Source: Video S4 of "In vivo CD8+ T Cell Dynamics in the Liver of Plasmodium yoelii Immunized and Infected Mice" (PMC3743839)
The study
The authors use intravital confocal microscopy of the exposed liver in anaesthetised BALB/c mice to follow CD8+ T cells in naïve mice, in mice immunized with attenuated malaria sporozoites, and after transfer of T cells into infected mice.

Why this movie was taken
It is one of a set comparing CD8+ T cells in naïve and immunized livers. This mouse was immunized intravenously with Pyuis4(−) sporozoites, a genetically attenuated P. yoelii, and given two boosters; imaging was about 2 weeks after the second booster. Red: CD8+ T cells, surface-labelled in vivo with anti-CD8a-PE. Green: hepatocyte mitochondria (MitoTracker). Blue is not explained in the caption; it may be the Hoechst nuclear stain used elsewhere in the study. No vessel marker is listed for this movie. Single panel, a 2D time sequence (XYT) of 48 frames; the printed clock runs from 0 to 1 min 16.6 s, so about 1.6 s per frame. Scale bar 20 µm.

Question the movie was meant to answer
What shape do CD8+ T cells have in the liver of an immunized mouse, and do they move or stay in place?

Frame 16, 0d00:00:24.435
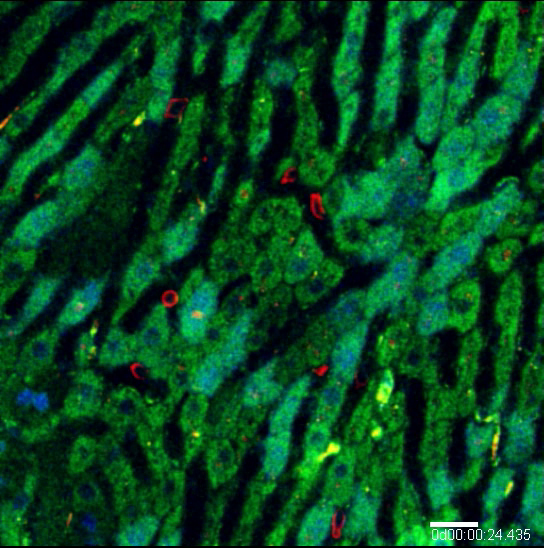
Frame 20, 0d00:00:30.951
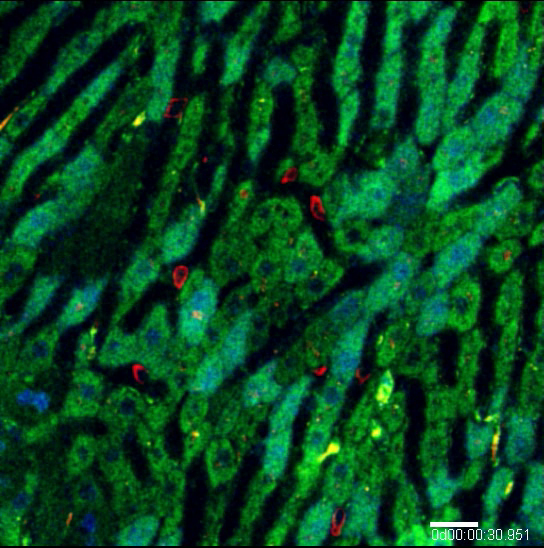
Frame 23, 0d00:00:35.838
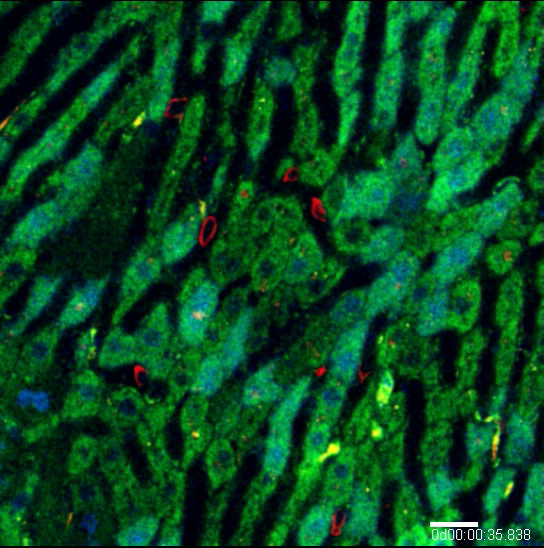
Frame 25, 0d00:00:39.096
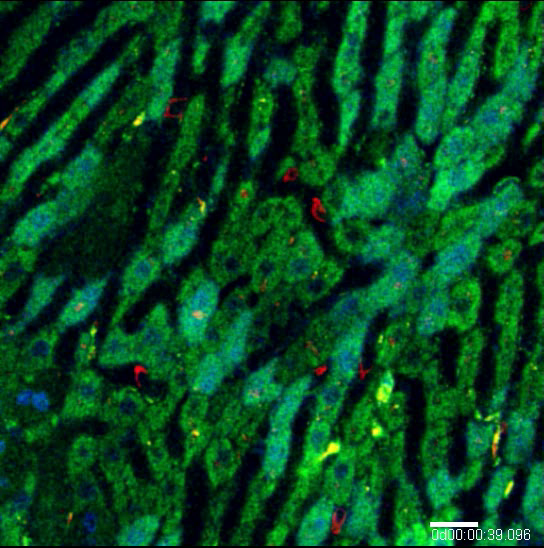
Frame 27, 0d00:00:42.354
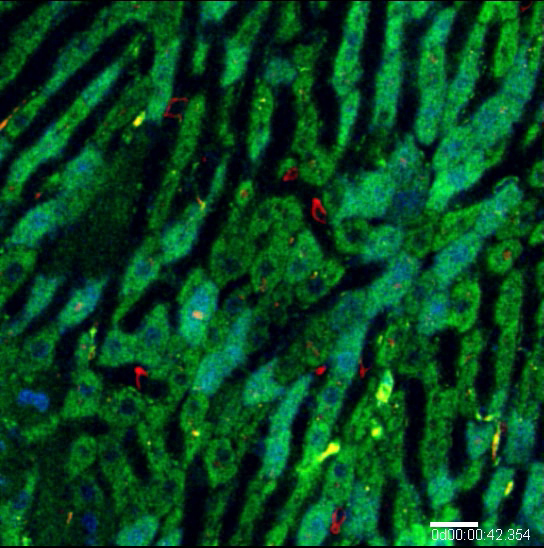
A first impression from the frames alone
Retained round T cell is released in stop-go steps and deforms from ring to teardrop to long oval. Seen: the cell keeps its place for about 24 s, then advances roughly 4, 4, 2, 4, 3 and 15 µm in successive 1.6 s frames and is gone in the next. A trailing taper appears at frames 18-20 and is replaced by a smooth oval about 12 µm long. The small steps occur while it rounds the oval hepatocyte, and the large jump follows as it enters the straight channel beyond. Known: free sinusoidal blood is faster and T-cell crawling much slower. Inference: the speed may be set by local geometry plus short-lived adhesion, a braked sliding state between arrest and free flow. This state is easily missed at the slower frame rates usual for 3D imaging.

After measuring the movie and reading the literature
Halted liver T cell slips free in jerks
In an immunized mouse liver, one round T cell lodged at a junction of tiny blood channels crept loose over about ten seconds, moved off in uneven jumps while stretching from a ring to a teardrop to a long oval, and then left the view.

The liver's blood channels are hardly wider than a T cell, so a round cell may be stuck by grip, by fit or by both. The tests that would tell these apart, a flow signal, a wall marker and adhesion blockade, cannot be run on this movie. The one rule that could be tested, that local width sets speed, was not supported: rank correlation 0.02 over seven steps, and 0.64 with p = 0.17 without the first.

What is seen is clear, in one of nine tracked CD8+ objects. For about 13 s the cell is almost still, averaging 0.09 µm per frame. It then creeps 1.7 µm over seven frames, which the reader missed, and moves 1.1, 4.3, 3.7, 1.5, 4.3, 3.2 and 14.8 µm in successive 1.6 s frames before it is gone. A second tracking method agrees, with 13.4 µm for the last step. The ring gains a small rear taper and ends as an oval 13.6 by 6.5 µm. The tissue does not move. The section area also grows, so part of the lengthening may come from how the focal plane cuts the cell.

The cell began at the mouth of a side gap 2.9-3.8 µm wide, narrower than itself, where this joins a sinusoid 7-9 µm wide. Wedging therefore explains its stop as well as adhesion does. Its speeds of 40-543 µm/min exceed the highest track velocity plotted, about 33 µm/min, so flow is the likely but unmeasured motor. The rear tip advances every frame, so there is no fixed anchor.

A flow pulse is not excluded. None of six reliably tracked retained cells ever steps more than 1.07 µm, but two make small coincident steps at frame 23, with the largest jump.

A second round, tailed cell vanishes between frames 15 and 16 but may have left the plane. Four other movies have frames 30-57 s apart and cannot show such a release.

The paper describes the two end states, stationary or at bloodstream velocity, in naive mice, and calls cells in immunized livers amoeboid patrollers. The nearest opened paper, a review, describes rounded effector memory cells moving freely with transient contacts; jumps on tether breakage are known in rolling neutrophils. What remains new is the frame-by-frame record of one departure.

This immunized liver thus held at least one round cell that stopped and slid away; how common or how caused, the movie cannot say.

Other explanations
These overlap and need not sum to one.
1. Mechanical plug freed without any bond, then sliding in a nearly cell-wide channel (about 30%). For: 2.9-3.8 µm gap against a 7-8 µm cell; channel 7-9 µm. Against: taper; the pause at frame 20 has no local narrowing.
2. Changing local flow, steps sampling pulses (about 30%). For: flow is unmeasured; 1.6 s sampling aliases breathing and heartbeat; at frame 23, the target's largest step, cell A makes its largest step of the movie (0.95 µm) and B one above its 95th percentile (0.77 µm). Against: 0 of 6 reliable retained cells step over 1.07 µm at any time, and none shows a matching rise through frames 17-22, apart from G's 1.07 µm at frame 20. Adherent cells report flow poorly.
3. Active crawling with a uropod (about 10%). For: teardrop; creep before release. Against: ring shape before; 40-543 µm/min.
4. Imaging artefact (about 3% for the movement). Against: registration. Raster skew would be about 6% at 9 µm/s if the scan is single-pass, against about 75% lengthening. A change of section plane remains possible for part of the lengthening.

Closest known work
Nearest opened: PMC7527534 (review): liver CD8+ effector memory cells 'were rounded and moved freely in blood vessels with occasional and transient interactions' with sinusoidal endothelium, unlike amoeboid resident cells. Same behaviour class. Left as new: only the frame-by-frame positions and shapes of one such departure.
PMC10556561 (passages opened): liver CD8+ crawling or floating explained by sinusoids and blood flow; says 30 s imaging is insufficient for movement in vessels. Brain data; the primary liver paper it cites was not retrieved.
PMC4928115 (passages opened): rolling neutrophils jump forward when a rear tether breaks. Same stop-and-jump logic; differs in cell, high shear, P-selectin surface and visible tethers.
PMC5958313 (passages opened): CD8+ patrolling and arrest in infected liver, 30 s frames; no release in what I read.
PMC9580869 (passages opened): T-cell movement constrained by sinusoids; no release.
PMC3743839 (source): both end states, not the transition.

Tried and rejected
Speed set by channel width: not supported, rho 0.02, p 0.97.
Fixed rear anchor: rejected, rear tip moves each frame.
Tissue shift or codec artefact: excluded.
Staining dilution as proof of membrane stretch: rejected, red fell before release and in other cells too.
Shared flow pulse: 0 of 6 reliable retained cells jump, but A and B make small coincident steps at frame 23; not excluded.
Trackers for E and F: faint, dropouts, not used.
Flow marker: scattered green lumen spots, no readable tracks.
Object in frame 7 only: compact, 184 pixels; a transit without a speed.
Top-right cell: round teardrop in frames 1-3, shrinks, gone between 15 and 16, faint beads beside it; it never steps over 0.73 µm while seen, so out-of-plane loss is as likely as release.

